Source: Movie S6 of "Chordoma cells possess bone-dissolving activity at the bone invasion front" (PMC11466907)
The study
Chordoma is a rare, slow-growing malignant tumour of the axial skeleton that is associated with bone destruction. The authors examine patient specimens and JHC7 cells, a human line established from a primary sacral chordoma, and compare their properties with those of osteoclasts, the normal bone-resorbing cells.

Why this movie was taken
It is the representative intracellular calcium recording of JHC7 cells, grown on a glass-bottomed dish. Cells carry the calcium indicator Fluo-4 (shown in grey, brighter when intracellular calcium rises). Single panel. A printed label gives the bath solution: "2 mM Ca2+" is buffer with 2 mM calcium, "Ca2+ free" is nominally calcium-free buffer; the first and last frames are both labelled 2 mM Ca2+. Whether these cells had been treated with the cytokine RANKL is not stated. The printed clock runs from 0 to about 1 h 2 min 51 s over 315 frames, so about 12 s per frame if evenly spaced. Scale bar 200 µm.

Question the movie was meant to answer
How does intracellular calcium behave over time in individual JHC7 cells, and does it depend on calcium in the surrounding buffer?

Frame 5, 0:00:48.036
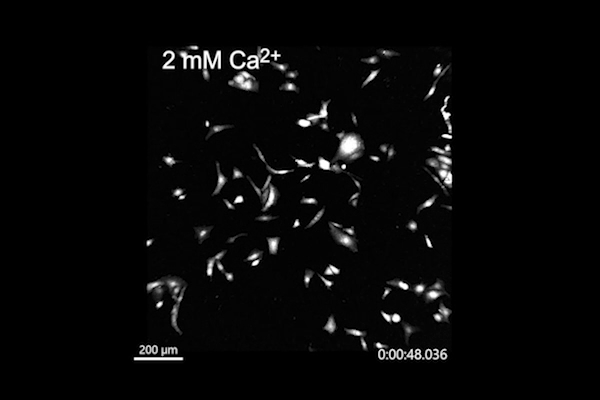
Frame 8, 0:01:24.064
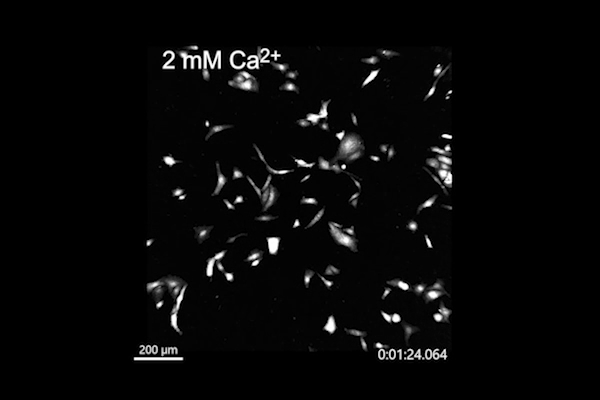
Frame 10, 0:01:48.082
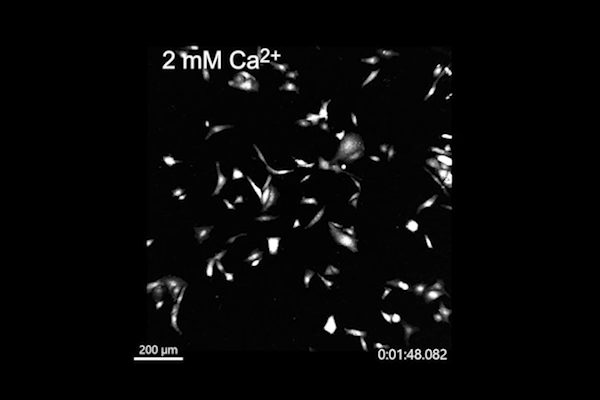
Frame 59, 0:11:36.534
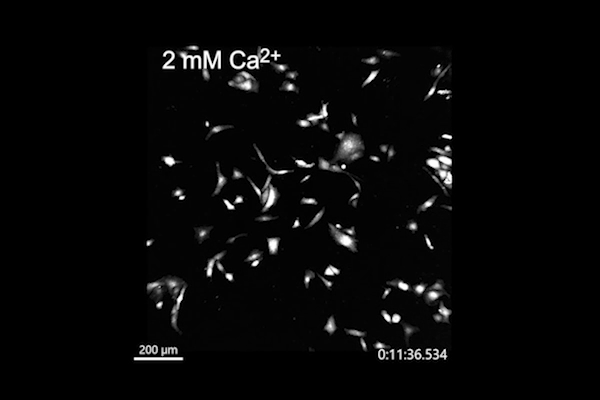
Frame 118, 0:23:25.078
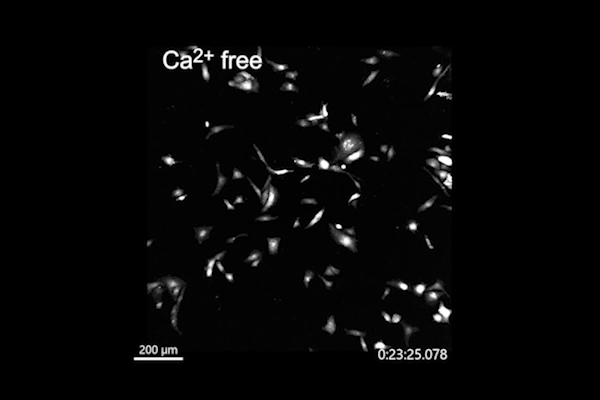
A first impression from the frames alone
The cells' two-minute oscillation has nearly the same period as bath pulses that begin before the population synchronises. In the kymograph the loose material jumps about every 9-10 frames (roughly 110-120 s) from about frame 17 onward. The notes give the trapezoidal cell a period of about 113 s, and shared rises of 20 or more cells begin only from about 8:30 (frame 43). A regular mechanical or solution pulse was therefore present for minutes before most cells joined it. This looks like gradual entrainment of excitable cells, or cells acting as followers of a pump, and less like a purely intrinsic rhythm. If so, the reported oscillation period would be partly set by the apparatus. Flow-evoked ATP release or mechanosensitive channels are possible routes, but this is inference.

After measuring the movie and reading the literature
Cell calcium rhythm shares timing with bath pulses
In this one recording something nudges loose material in the dish about every 115 seconds from the start, and tumour cells that first flicker out of step come to flicker together around those nudges, but whether the nudges cause this is not settled.

What could not be done comes first: there is one calcium movie, no static bath and no second pulse interval, so cause is untested. A cell-by-cell test that keeps each cell's own rhythm found 8 of 38 cells locked to the pulses at p<0.05, and 0 of 38 after correction.

What is seen is solid. At the upper right edge a loose fibre and a scrap of debris jump and settle back. The series has a mean interval of 9.6 frames, or 115 s, begins near frame 7 and continues through calcium-free buffer while nearly all cells are silent. Cell calcium therefore does not cause it, and the field itself does not shift. Non-oscillating cells begin to lose signal at frame 113 and regain it at frame 208, both on a jump, which suggests, without proving, that jumps mark solution movement.

The cells were active from the start: 39 in frames 2-22, out of step. As a group they later gathered around the jumps, with pooled locking rising from 0.19, not distinguishable from chance, to 0.78. Median intervals within one frame of 9.6 rose from 10 to 19 of 27 cells; 16 moved nearer and 7 further, p 0.051, or 0.019 with equal interval counts. Over the last nine cycles the population peak followed each jump by 1.6 frames and tended to share its irregularity, p about 0.02-0.04, but this weakens when earlier cycles are added. Gradual entrainment is the reading I favour, at about 45%. Islets do this under deliberate drug pulses, and steady flow can produce calcium transients in endothelial cells.

Much speaks for the rival, that the cells synchronise one another at a period that happens to be close. Of 277 rises, 92 precede the jump, 101 coincide and 84 follow. The trapezoidal cell, the first reader's main example, leads in 11 of 12 cycles. Synchrony measured without the jumps grows just as much. After calcium returns, jumps continue and the cells do not lock. Pure pulse-driven responses are unlikely.

The paper calls the oscillation spontaneous and autonomous. Fig. 3E shows one cell per plot, Fig. S5C only counts, and the calcium methods give no perfusion detail, though they cite an earlier paper I did not read. The finding is a caution about shared rhythm in this dish; it does not show that the oscillation itself is an artefact. A static bath, then pulses at 60, 120 and 240 s, would decide.

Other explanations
1. Cells synchronise each other and their period, about 9.5 frames, merely lies near the pulse period: about 35%. For: hop-independent synchrony grows equally; trapezoidal cell has its period from the start and leads the hop in 11 of 12 cycles; 0 of 38 cells lock individually after correction; no locking after calcium returns. Against: stable population lag (SD 0.28 frame) and jitter following in 9 late cycles; no dependence of timing on x or y (284 rises), although this does not exclude fast or diffuse coupling.
2. Each pulse directly evokes a transient in resting cells (pure followers): about 10%. Against: 39 cells active out of step in frames 2-22; 92 of 277 rises precede the hop; no group response after frame 217.
3. Combined: weak pulse effect plus cell-to-cell coupling: about 8%, not separable here.
4. Optical artefact (focus, level, stage): about 2%. Against: maximum shift 0.06 px, rises at differing phases, near-flat quiet cells. Image sharpness does vary at 9.65 frames while cells oscillate, but not clearly in calcium-free buffer, so it probably follows cell brightness.
5. Cell activity moves the fibre: excluded in practice; hops continue while cells are silent.

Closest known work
Nearest, opened: PMC6364940. Mouse islets with natural periods of about 2-10 min are entrained 1:1 or 2:1 by carbachol pulses every 2 min. Same: scattered calcium rhythms converge on an outside period. Differs: deliberate drug pulses, shown causal by switching them on, endocrine tissue.
Opened: PMC9729216. Steady shear causes mitochondrial calcium transients at about 10 mHz in endothelial cells overexpressing the uniporter, reduced by the PIEZO1 inhibitor GsMTx4 and absent in static cells. Same: flow can create calcium oscillation. Differs: steady flow, no pulse locking in the passages read.
Abstract only: PMC5859015, flow-induced calcium oscillations in osteocytes; PMC3797415, flow-evoked ATP release and calcium signalling in kidney duct.
Source, opened: PMC11466907 reports JHC7 oscillation, not its relation to the bath.
Left as new: only the observation that in this chordoma recording synchrony grows alongside an unreported bath pulse of nearly the same period. Searches found no other chordoma calcium-oscillation paper; that is a limited search.

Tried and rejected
Per-cell locking with each cell's own intervals preserved: 8 of 38 nominal, 0 of 38 after correction. Trapezoidal cell as a follower: rejected, leads in 11 of 12 cycles. Convergence of periods with all intervals: borderline, p 0.051; with equal counts p 0.019. Jitter test with earlier cycles: p 0.04-0.13. Image shift: none. Spatial lag for pulses (284 rises), calcium return (66 cells) or removal (21 cells): none. Particles in empty background at hops: none. Locking in frames 118-140: 33 rises, R 0.33, p 0.07; 20 later calcium-free rises show no fixed lag. Locking after calcium return: none. In frames 1-120 the automatic hop detector alone gives R 0.76, p 0.02, and p 0.057 for 5-102, so early hop times also rest on reading the kymograph. Fibre motion after frame 240 is unreliable as it breaks loose.

